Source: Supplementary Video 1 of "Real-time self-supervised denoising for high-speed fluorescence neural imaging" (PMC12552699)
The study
The authors develop FAST, a self-supervised method using a small 2D convolutional network to denoise fluorescence recordings, and test it on calcium, voltage and volumetric imaging in mice and zebrafish.

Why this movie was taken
It is a screen recording of a live in vivo two-photon calcium imaging experiment in a mouse, acquired at 30 Hz, with FAST running alongside. ScanImage windows (left and top, purple outline when labelled) control acquisition. The cyan box holds the Python display window, with RAW (left) and FAST denoised (right) greyscale images above a text console, and the MATLAB control app (model, save and buffer paths, Run button). The red box is an infrared camera monitoring the mouse; the green box is the buffer folder that receives acquired image files. The display window and outlines are absent at the start. The calcium indicator, brain region, scale and playback speed for this session are not given; no experiment clock or scale bar is visible in the frames supplied.

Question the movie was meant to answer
How does the software handle images during an ongoing acquisition, and how do the raw and processed views compare?

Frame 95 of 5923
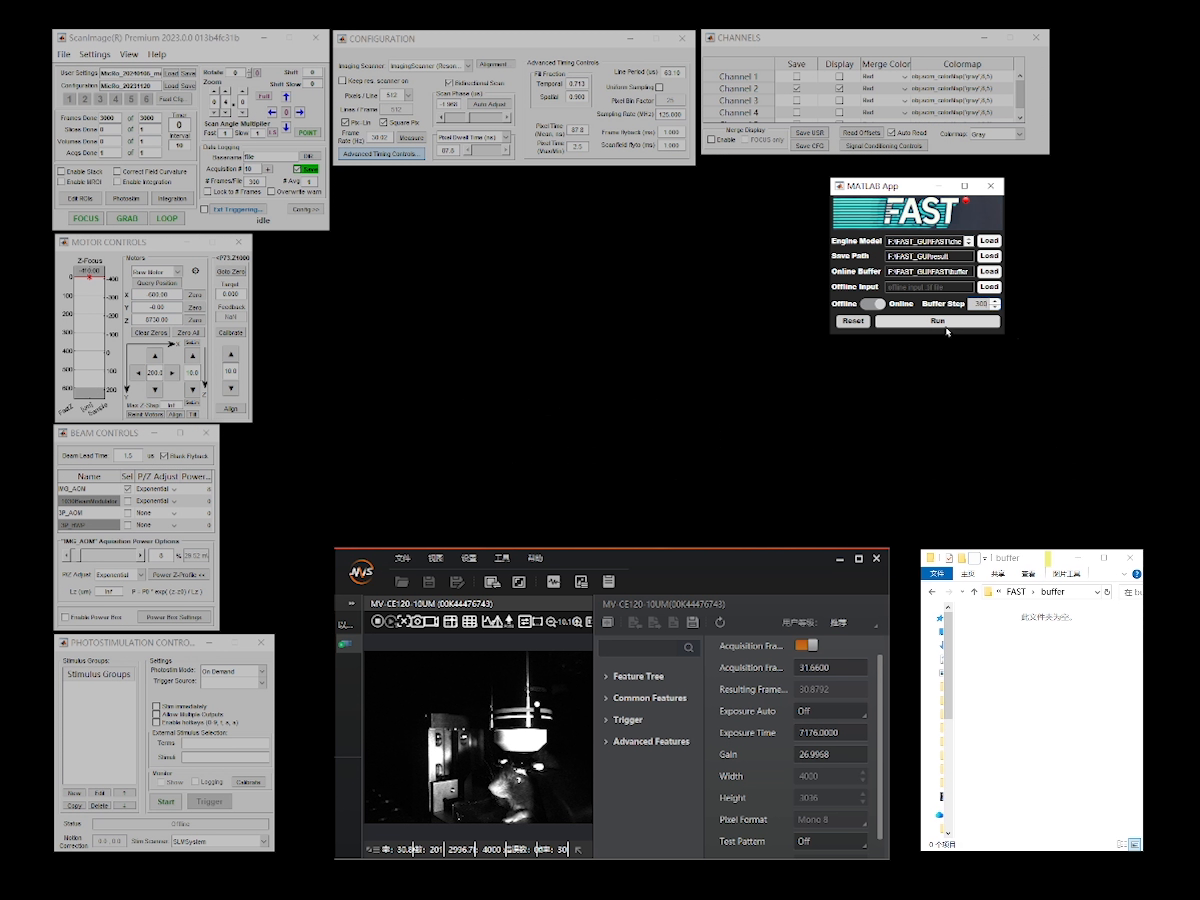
The living system is the brain of an awake or lightly restrained mouse (its state is not given), held beneath a microscope objective in the infrared view. Its neurons carry an unnamed calcium indicator. In such preparations, action potentials open voltage-gated calcium channels, calcium enters the cell and binds the indicator, and fluorescence rises within tens to hundreds of milliseconds, then decays more slowly as pumps and exchangers clear the calcium. Fluorescence is therefore a delayed, smoothed report of spiking, not the spikes themselves.

Scanning at 30.02 Hz samples each cell about every 33 ms, fast enough to follow most transients, but the roughly 88 ns spent on each pixel collects few photons, so shot noise can hide dim cells, fine processes and small calcium rises. The experiment will test whether FAST can recover these signals while recording continues. The buffer step appears to be 300 frames, about 10 s of neural activity and long enough to span whole transients.

For now, the neurons are not being recorded: ScanImage reads idle, the buffer folder is empty and no brain image is displayed. The animal is in place and the Run button is ready, but the cells' activity remains unseen, which is no evidence that they are silent.

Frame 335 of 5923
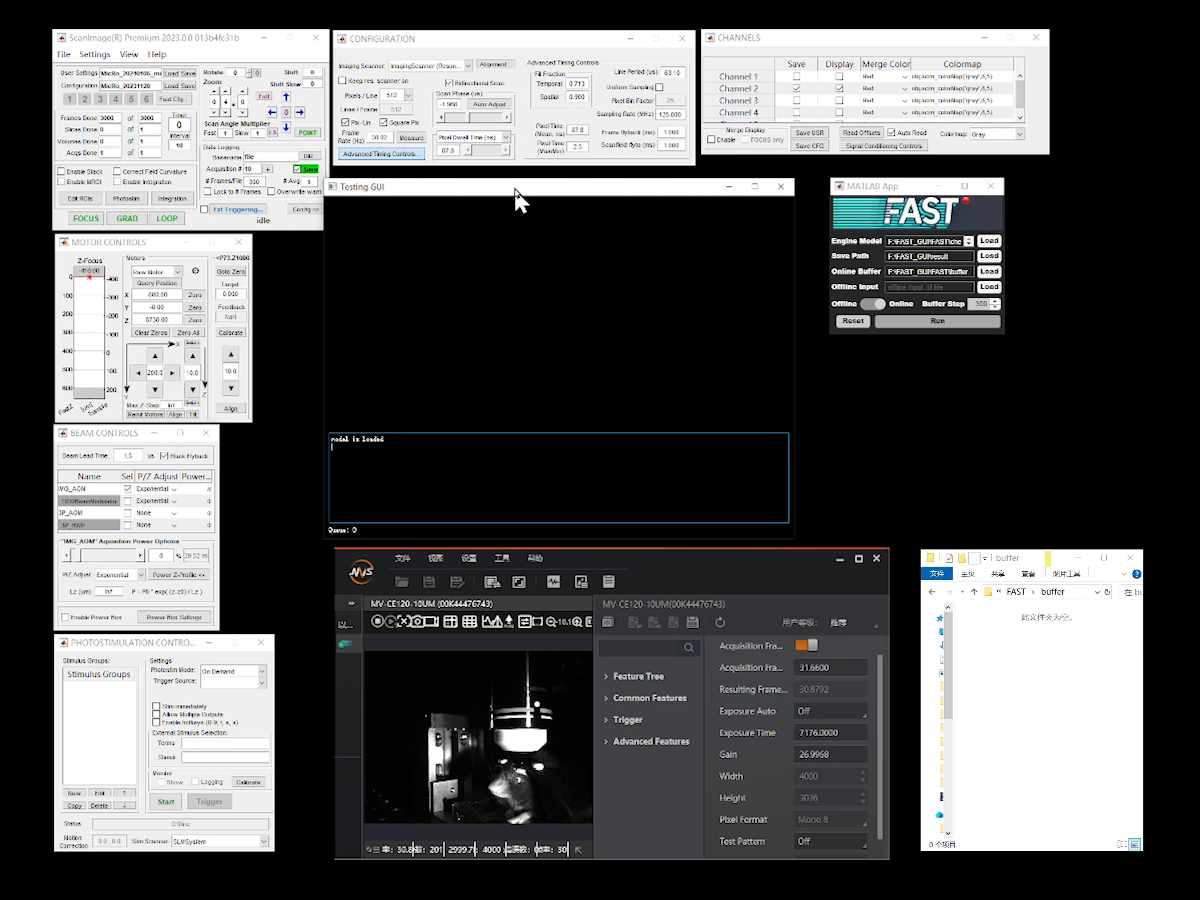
The neurons are still unrecorded: ScanImage stays idle, the buffer folder is empty, and the new display window holds no brain image. Any calcium transients over this interval went unsampled.

The mouse itself moves. Its forepaw changes position below the head early in the interval while the head stays fixed under the objective, so this is an awake, head-restrained animal making small limb movements. In other awake, head-fixed mice, large groups of cortical neurons change their activity with spontaneous movement and arousal [PMC11136495]. Movement can also shift the brain under the objective and mimic fluorescence changes, so both effects matter once scanning starts.

The denoiser is now ready, with its console reporting that the model is loaded and the queue at zero. It probably carries weights learned from earlier recordings, so what it later shows will combine fresh photons from these cells with learned expectations about neural signals.

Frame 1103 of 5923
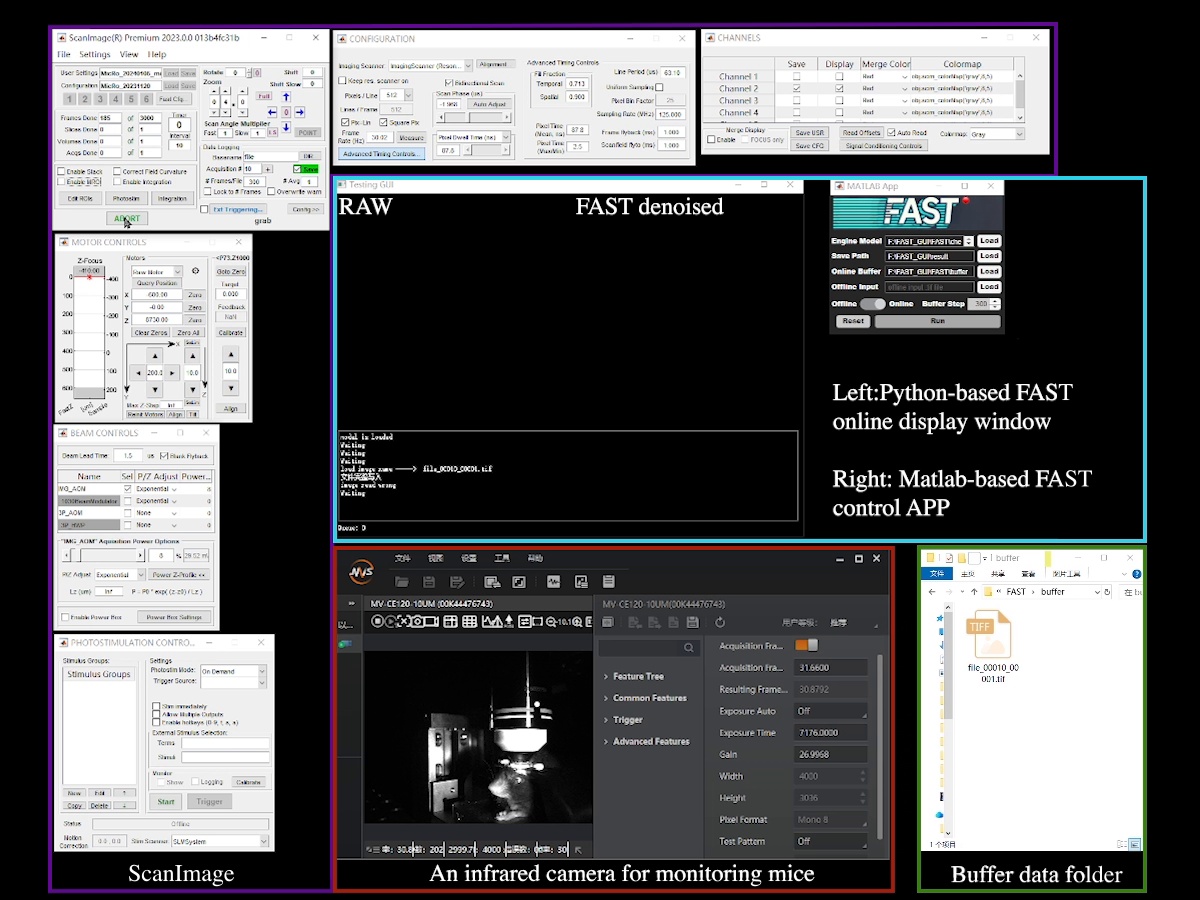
The neurons are now being sampled: ScanImage has switched from idle to grab and counts 185 of 3000 frames, about 6 s of a planned 100 s recording. As the laser sweeps the focal plane, indicator molecules there absorb two photons almost simultaneously and fluoresce, more strongly, for most such indicators, where spiking has raised calcium. The infrared camera probably sees the excitation light too: a steady glow appears under the objective just before the frame count starts.

That activity is being captured but not yet shown. The first TIFF has appeared in the buffer, yet FAST's attempt to load it ended in "image read wrong" and a return to waiting. The file is probably still being written, since 185 frames fall short of the 300-frame block. A transient early in the block could therefore rise and decay seconds before anyone sees it.

The mouse lifts and repositions its forepaws in several short bouts, the last after scanning began, while its head stays fixed. Those movements fall within the first seconds of recording, so movement-related neural activity or slight tissue displacement could be in the first block.

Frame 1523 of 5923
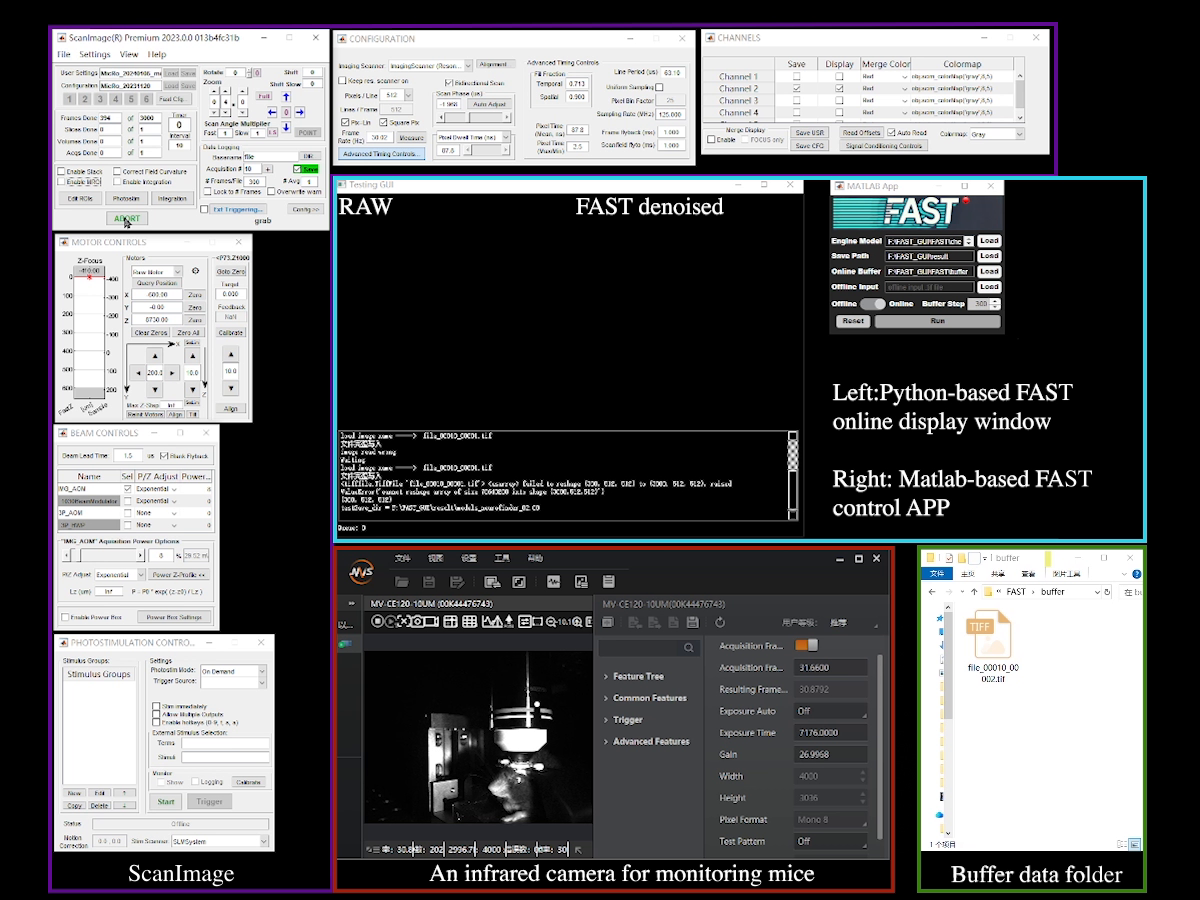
The neurons have now been sampled for about 13 s, with ScanImage advancing from 185 to 394 of 3000 frames, and their first complete block has reached the denoiser. That 300-frame block holds about 10 s of activity, long enough to contain whole calcium transients in many cells. FAST had failed again to read the file before succeeding, which supports the earlier guess that it was still being written. The reshape warning probably reflects a header expecting all 3000 frames, so it need not mean lost data.

The second file has replaced the first in the buffer, so sampling continues during processing, but the display is still blank. Its newest frames from the first block are already about 3 s old, longer than many transients.

The save path appears to name "neurofinder_02.00", a public calcium-imaging dataset, which supports the idea of weights learned elsewhere. Early in the interval, at about 7 s of recording, the mouse pulls its forepaw back beneath its head, and it makes a smaller movement at the end. The first of these falls inside the block being processed, so its neural counterpart, if any, has been sampled but not yet seen.

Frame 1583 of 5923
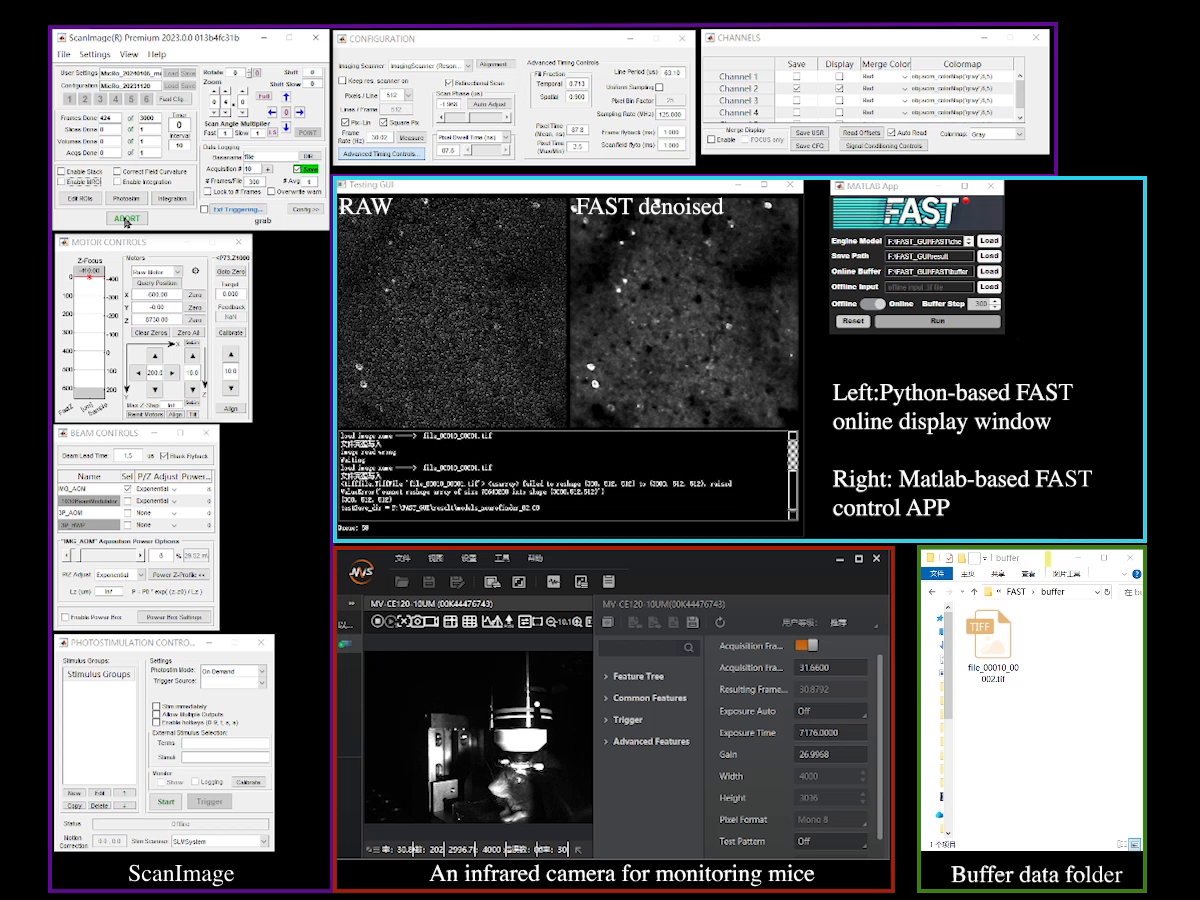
The recorded neurons are now visible for the first time. A sparse set of cell bodies stands out from a dimmer, mottled background that is probably neuropil, the mesh of indicator-filled axons and dendrites. Two neighbouring somata look like bright rings, as expected if the indicator fills the cytoplasm but is kept out of the nucleus. Dark round gaps in the denoised view may be unlabelled cell bodies, nuclei or small vessels cut across, and the broad dark patch probably lies under a larger vessel that absorbs and scatters light.

The brightest cells also appear in RAW, so FAST did not invent them; the dimmer somata and gaps that shot noise hides there need support over time. One view cannot separate recent spiking from high resting calcium or strong indicator expression.

ScanImage has reached frame 424, so images from the first block are at least 4 s old, and the queue of about 58 probably holds processed frames awaiting display.

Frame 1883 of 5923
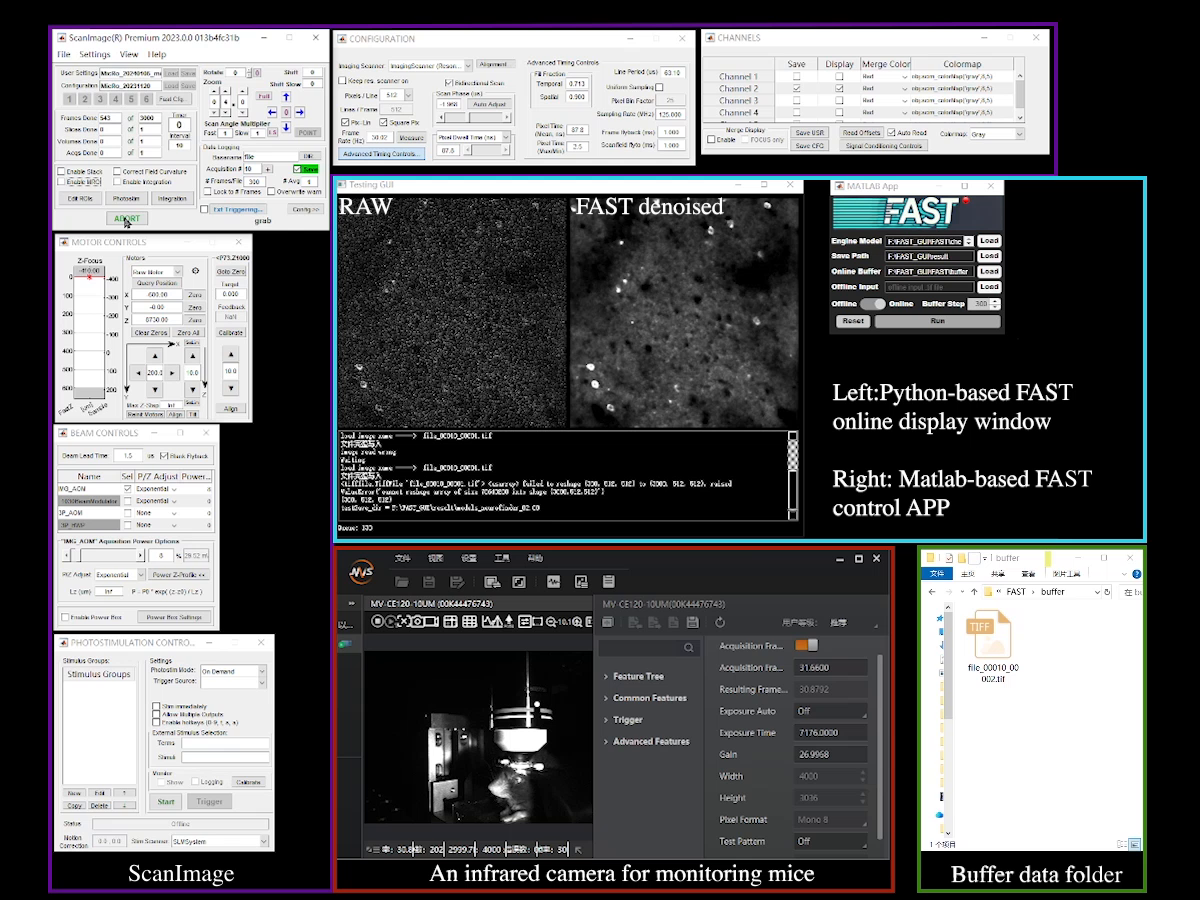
Individual neurons take up calcium one after another in this first stretch of visible activity. A soma below the bright lower pair rises early in the interval and stays up, another in the lower middle of the field brightens for a few seconds and eases, and late on a soma near the top and one near the right edge begin to rise. All four have RAW counterparts and hold their positions, so these are separate calcium loads and not sideways motion of the brain.

The neuropil looks brighter across the denoised field, by about 15%, but the RAW signal averaged over the same tissue stays within 1% of its starting level. The brightening therefore comes mostly from how FAST's panel is scaled to its own brightest cells, and does not report a wave of calcium entry into axons and dendrites.

The dark round gaps persist in place. That recurrence supports real anatomy, since shot noise changes from frame to frame.

The console still lists only the first file while ScanImage has reached frame 543, so the displayed activity is at least 8 s old and cannot be matched by eye with the mouse's posture in the infrared view. The queue has grown, in four steps of about 60 entries for this 300-frame block, which suggests that denoising is outpacing display.

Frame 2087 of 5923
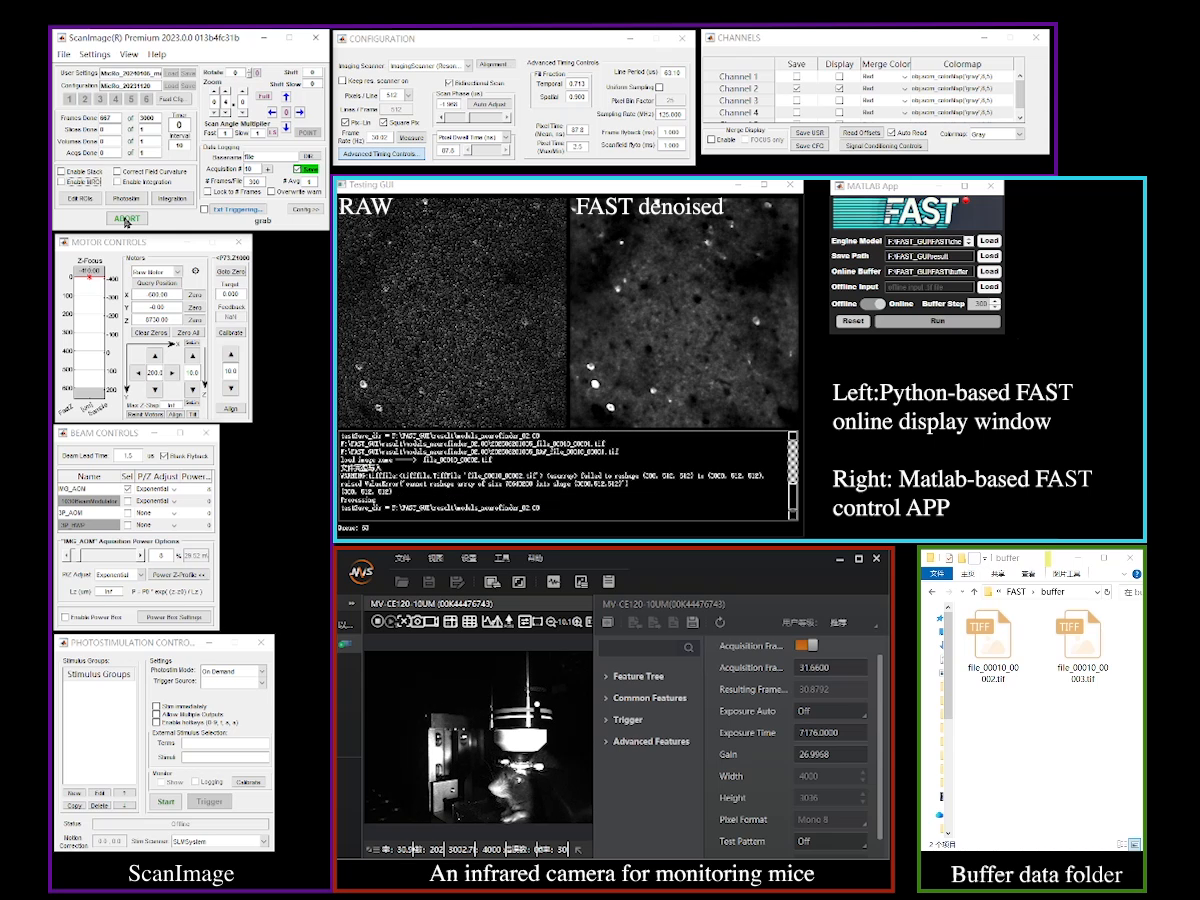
Several neurons load with calcium while others clear it. The soma below the lower pair gains most: its RAW signal above the neuropil roughly triples by late in the interval, and the lower cell of the pair climbs with it. The neuron near the right edge, already lit, doubles early on as a ring-like body, then eases back to about its starting level, so this was a transient lasting a few seconds. A small soma in the lower field appears as well.

Elsewhere calcium falls. The right-hand soma of the small upper-left cluster halves, its left-hand neighbour dips and then recovers, and a soma near the top of the field fades. A whole-field display or focus change would not readily push cells in opposite directions, so spiking in some and clearance in others is more likely. RAW shows matching spots, so FAST is sharpening real photons here.

The queue drains steadily from about 130 to 65 now that the first block is finished, while ScanImage advances from 543 to 667. If each queue entry is one frame, these cells are being replayed at just over half speed, about 14–16 s late, so the transients look slower than they were. The second block has begun processing, and a third file is already filling.

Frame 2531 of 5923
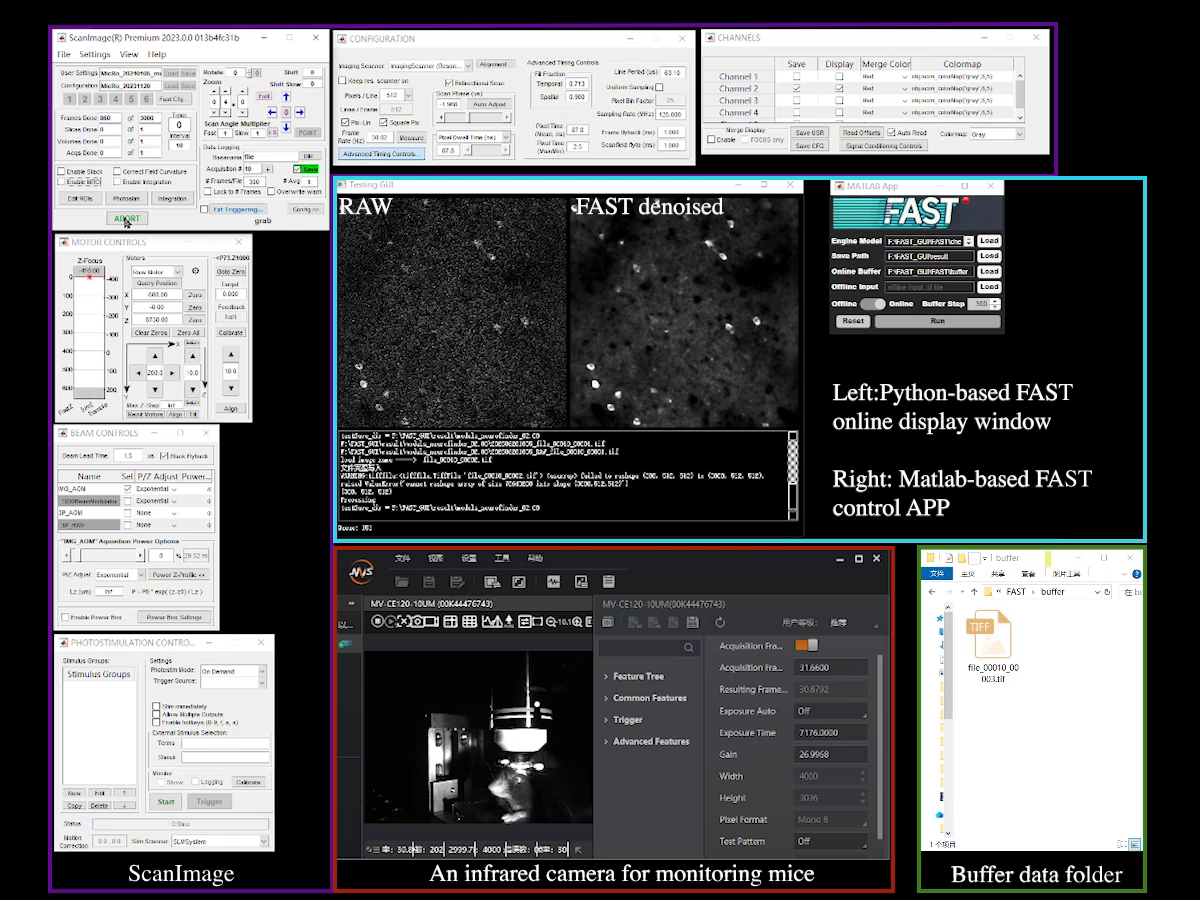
A group of neurons near the top of the field fires within about 1.5 s of recorded time. The largest, an irregular soma with short tapering processes, brightens almost fourfold in RAW, and three neighbours rise with it. Their courses then differ: one flashes only briefly, the irregular cell and another sink to roughly half to two-thirds of their peaks, and the one beside it keeps its load. Shared input probably started the episode, while each cell's own spiking set how long it lasted.

Later the neuron just inside the right-edge cell lights up from almost nothing, as does another soma near the lower pair. The left-hand soma of the upper-left cluster drops to about a quarter of its signal and recovers only partly. The right-edge neuron dips before brightening again, and the lower pair stays bright.

As the display passes from the first block to the second, many cells jump at the same instant. Each 300-frame block adds only about 240 queue entries, so roughly 2 s of activity is probably never shown at this join, and changes there cannot be timed.

The queue falls to about 28, then climbs past 170 as the second block is denoised, and ScanImage reaches about frame 860. The mouse moves its forepaw late in this interval, but the cells on display are about 14–16 s older than that movement.

